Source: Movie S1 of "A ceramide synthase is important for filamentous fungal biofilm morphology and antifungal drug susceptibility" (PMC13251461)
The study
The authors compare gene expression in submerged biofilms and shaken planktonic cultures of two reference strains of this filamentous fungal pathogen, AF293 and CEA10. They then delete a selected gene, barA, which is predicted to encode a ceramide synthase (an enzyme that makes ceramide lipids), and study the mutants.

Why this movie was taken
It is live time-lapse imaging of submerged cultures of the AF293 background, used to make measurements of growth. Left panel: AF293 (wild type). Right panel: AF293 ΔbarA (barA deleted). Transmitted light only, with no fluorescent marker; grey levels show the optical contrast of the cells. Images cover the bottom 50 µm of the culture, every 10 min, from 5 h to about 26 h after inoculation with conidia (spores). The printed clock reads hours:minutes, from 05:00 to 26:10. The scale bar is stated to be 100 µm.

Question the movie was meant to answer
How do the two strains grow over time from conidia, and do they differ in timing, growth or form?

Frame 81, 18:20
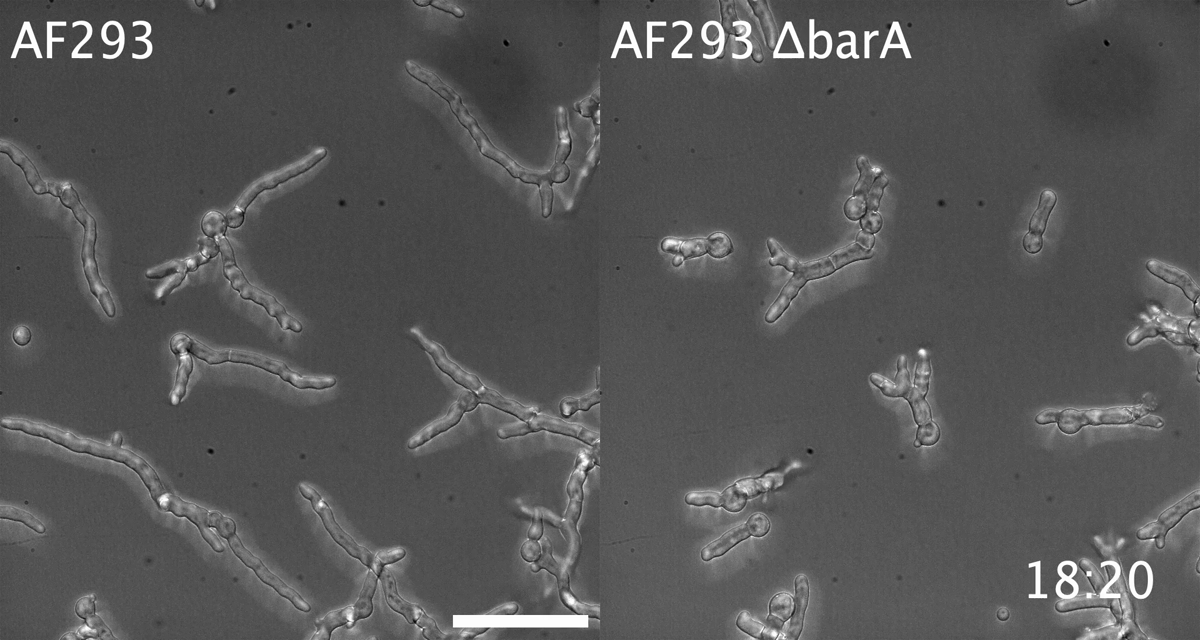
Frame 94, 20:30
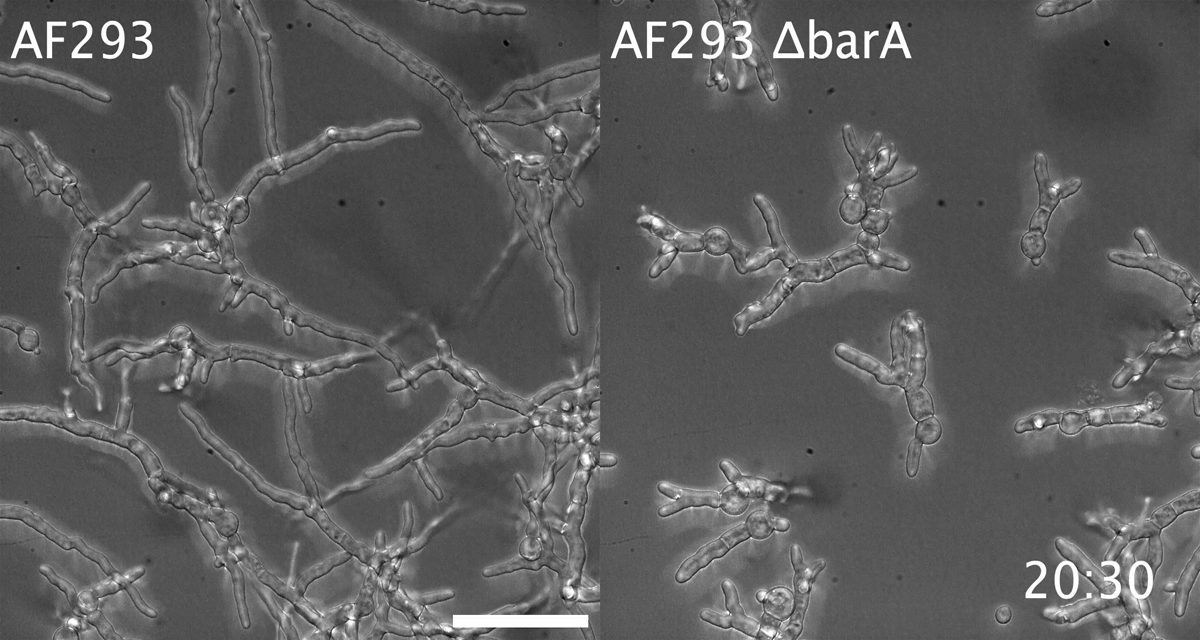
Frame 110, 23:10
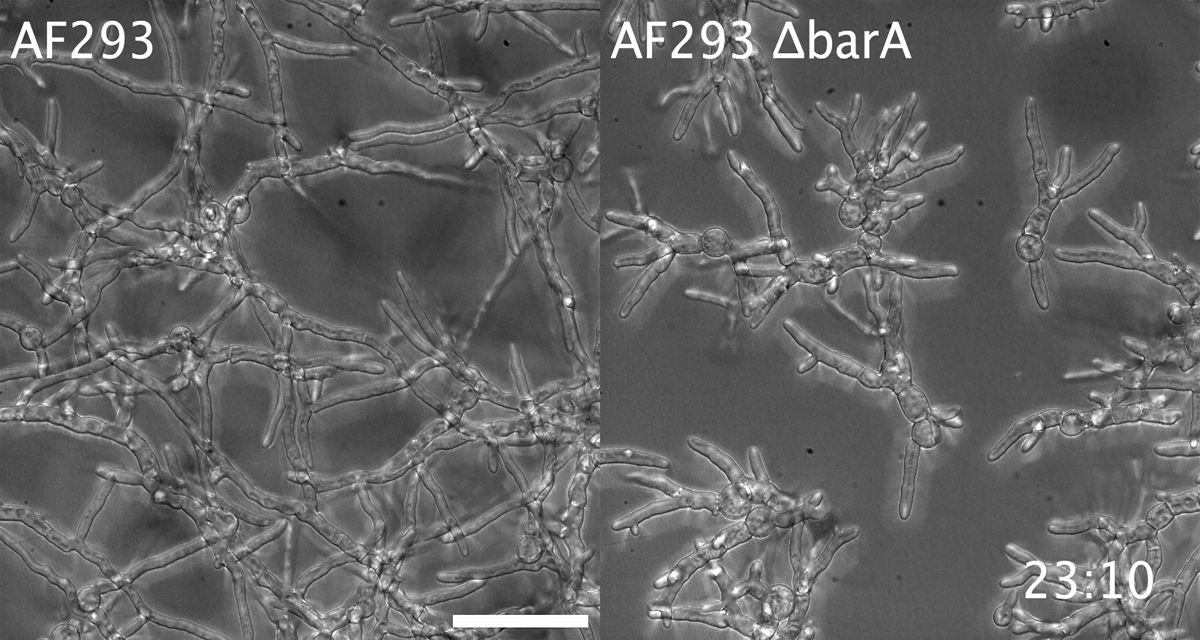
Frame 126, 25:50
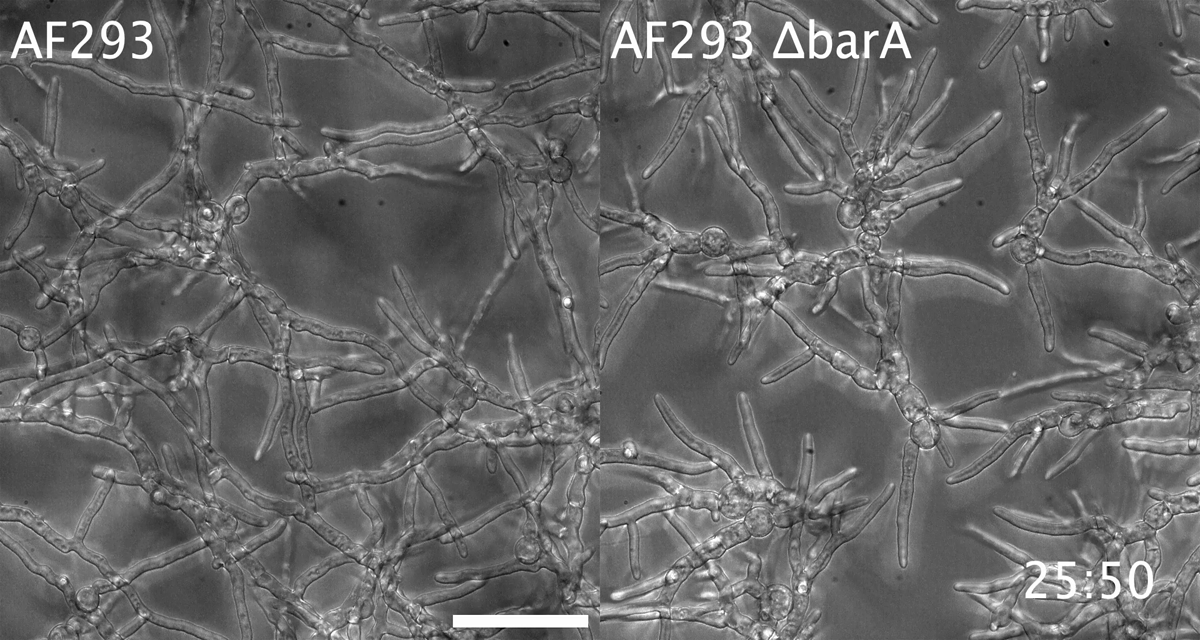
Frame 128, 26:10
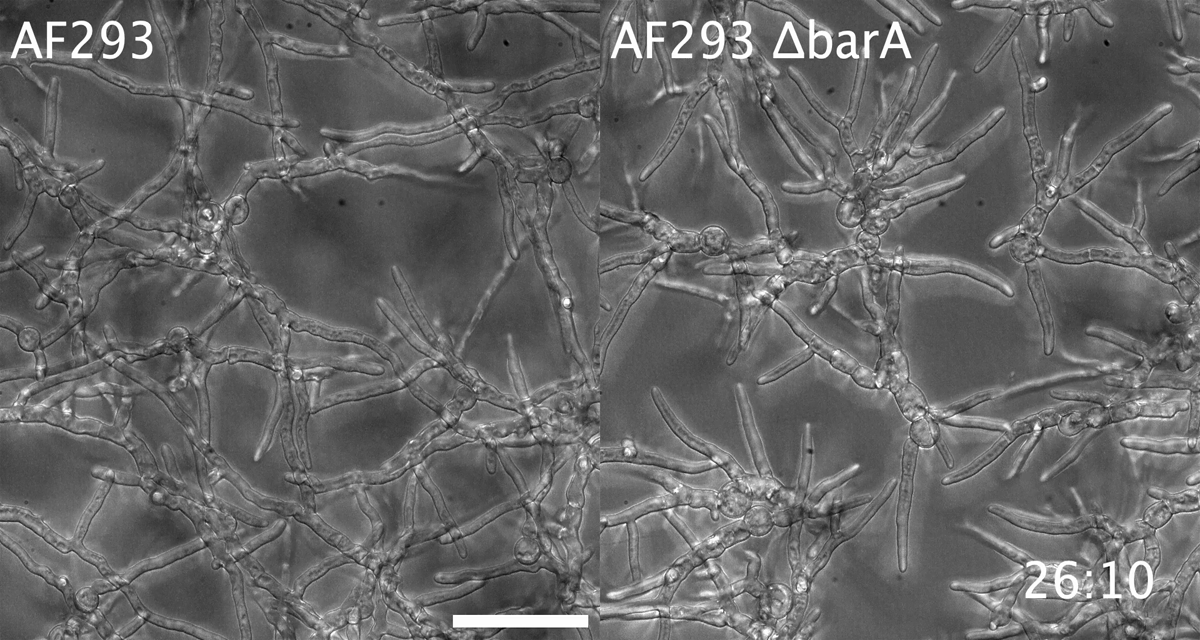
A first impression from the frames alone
The collapsed sister prong of the burst germling appears to refill and extend again after about four hours. Seen: after the first burst the sister prong is thin and its end stays in place from about 17:40 to 21:10. At 21:10 its end is bright, and from about 21:50 to 24:20 it looks wider and its end lies farther out relative to the spore body (very roughly 10-15 µm by the scale bar). The notes recorded only that it thinned and stopped. Known: fungi seal damaged compartments at septa and can regrow a new hypha inside an emptied one. Inference: a living compartment behind the damage may be growing through the old wall, or the prong was resealed and re-pressurised. A neighbouring hypha overlies this area from about 21:50 and could mimic the change.

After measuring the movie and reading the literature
Burst mutant branch refills and grows out again
In one young cell of a mould lacking a ceramide-making gene, with no drug added, a branch that collapsed when its twin burst refilled about three and a half hours later and grew a new, narrower tip.

A hypha is a pressurised tube, and a burst tip usually costs the fungus its end compartment. In Movie S1 one forked germling of the ceramide synthase mutant bursts, and the first reader suspected that its collapsed twin prong later revived. In the one prong that I could follow (1 of 1), it does. How it does so is untested: that needs a wall dye, z-planes and a cytoplasmic marker, and the movie has one plane and no label.

Between 17:10 and 17:20 the upper prong discharges a granular cloud while the lower prong loses contrast and halo and shrinks slightly, 20 minutes before the stated start. For about three hours it is a pale, tapered shell. It was not wholly still: its end crept about 8 px outward by hand reading, and grey levels inside changed little at the burst (104 to 100 mid-prong; pre-burst apex within the quiet range). So complete emptying is a visual judgement.

From about 20:40 a bright body lies behind the old end; by 21:10 it reaches the apex, where brightness rises from 14 to 92 grey levels above background. The blunt end then advances, and at about 23:00 a narrower tip emerges and grows until about 24:10. Net gain is about 21 px, 15-16 µm by the scale bar. A fixed speck rules out drift, and neighbours stay separate.

The best reading is regrowth from living cytoplasm behind the damage. A separate hypha inside the old wall is about even odds; a resealed, re-pressurised prong is the main rival.

Repetition is weak. In Movie S2 a mutant tip of the second strain bursts, a rounded tip is back five frames later, and it bursts again without a seen return, but at the panel edge. Movies S3 and S4 cannot test it. No discharge was seen in sampled wild-type frames, but this was no full count, an automatic detector gave no strain difference, and Fig 6E shows SYTOX signal in untreated wild type too. No claim about barA follows.

The paper uses these movies for growth rate, width and germination and discusses lysis with voriconazole; the Fig S5 plot was not viewed. In this species caspofungin bursts tips, and intrahyphal hyphae regrow in the dead cells (PMC4576100). What is left as new is one drug-free recovery in this mutant, timed at 10-minute steps: a real, modest new case of a known kind.

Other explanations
1) The prong never emptied: it deflated, its membrane resealed, and the same cytoplasm was re-pressurised (about 0.35). For: small grey-level change at the burst, 8 px creep, re-inflation of the old outline. Against: visible loss of contrast and halo for about 3 h, and a bright body arriving from behind. 2) Overlying neighbour (<0.03): refuted, neighbours stay separate. 3) Drift or focus change (<0.05): fixed speck steady; germling tilt explains some y movement but not the outward growth. 4) Swelling or debris in a dead shell (about 0.05): does not explain a narrow tip about 10 px beyond the old outline.

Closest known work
PMC4576100 (opened), nearest: A. fumigatus tips burst under caspofungin, septa form, some burst hyphae regrow and intrahyphal hyphae form in lysed cells, 6-8 h after drug removal, by microfluidic imaging. Same species and similar sequence; left as new: one such recovery without drug in a ceramide synthase deletion strain, with 10-min timing. PMC8376064 (opened) states that intrahyphal hyphae grow from septa after echinocandin tip lysis, citing Moreno-Velásquez 2017. PMC5610538 (that paper) could not be opened. PMC5641377 (abstract only): intra-hyphal hyphae in swollen hyphae of an undrugged Colletotrichum mutant, so a drug-free mutant setting is not new in fungi. PMC3084840 (abstract opening only): Fusarium Bar1 mutant, growth defect and no sterol-rich tip domain.

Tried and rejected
Automatic width and unconstrained tip tracking (impossible widths and window-edge hits). Brightness-drop burst detector: flagged the known burst (f75, x 1127) but also many places in wild-type panels (74 and 70 events against 99 and 53 in the mutant panels), so it cannot count bursts and gives no strain difference. Lower-left germlings in Movie S1 and Movie S2: dark smear or out-of-focus growth, no clear discharge, not counted. A second granule cloud beside the same germling at f93: its source was not resolved. The wider claim that ΔbarA tips repeatedly burst and rescue themselves was dropped as uncounted.

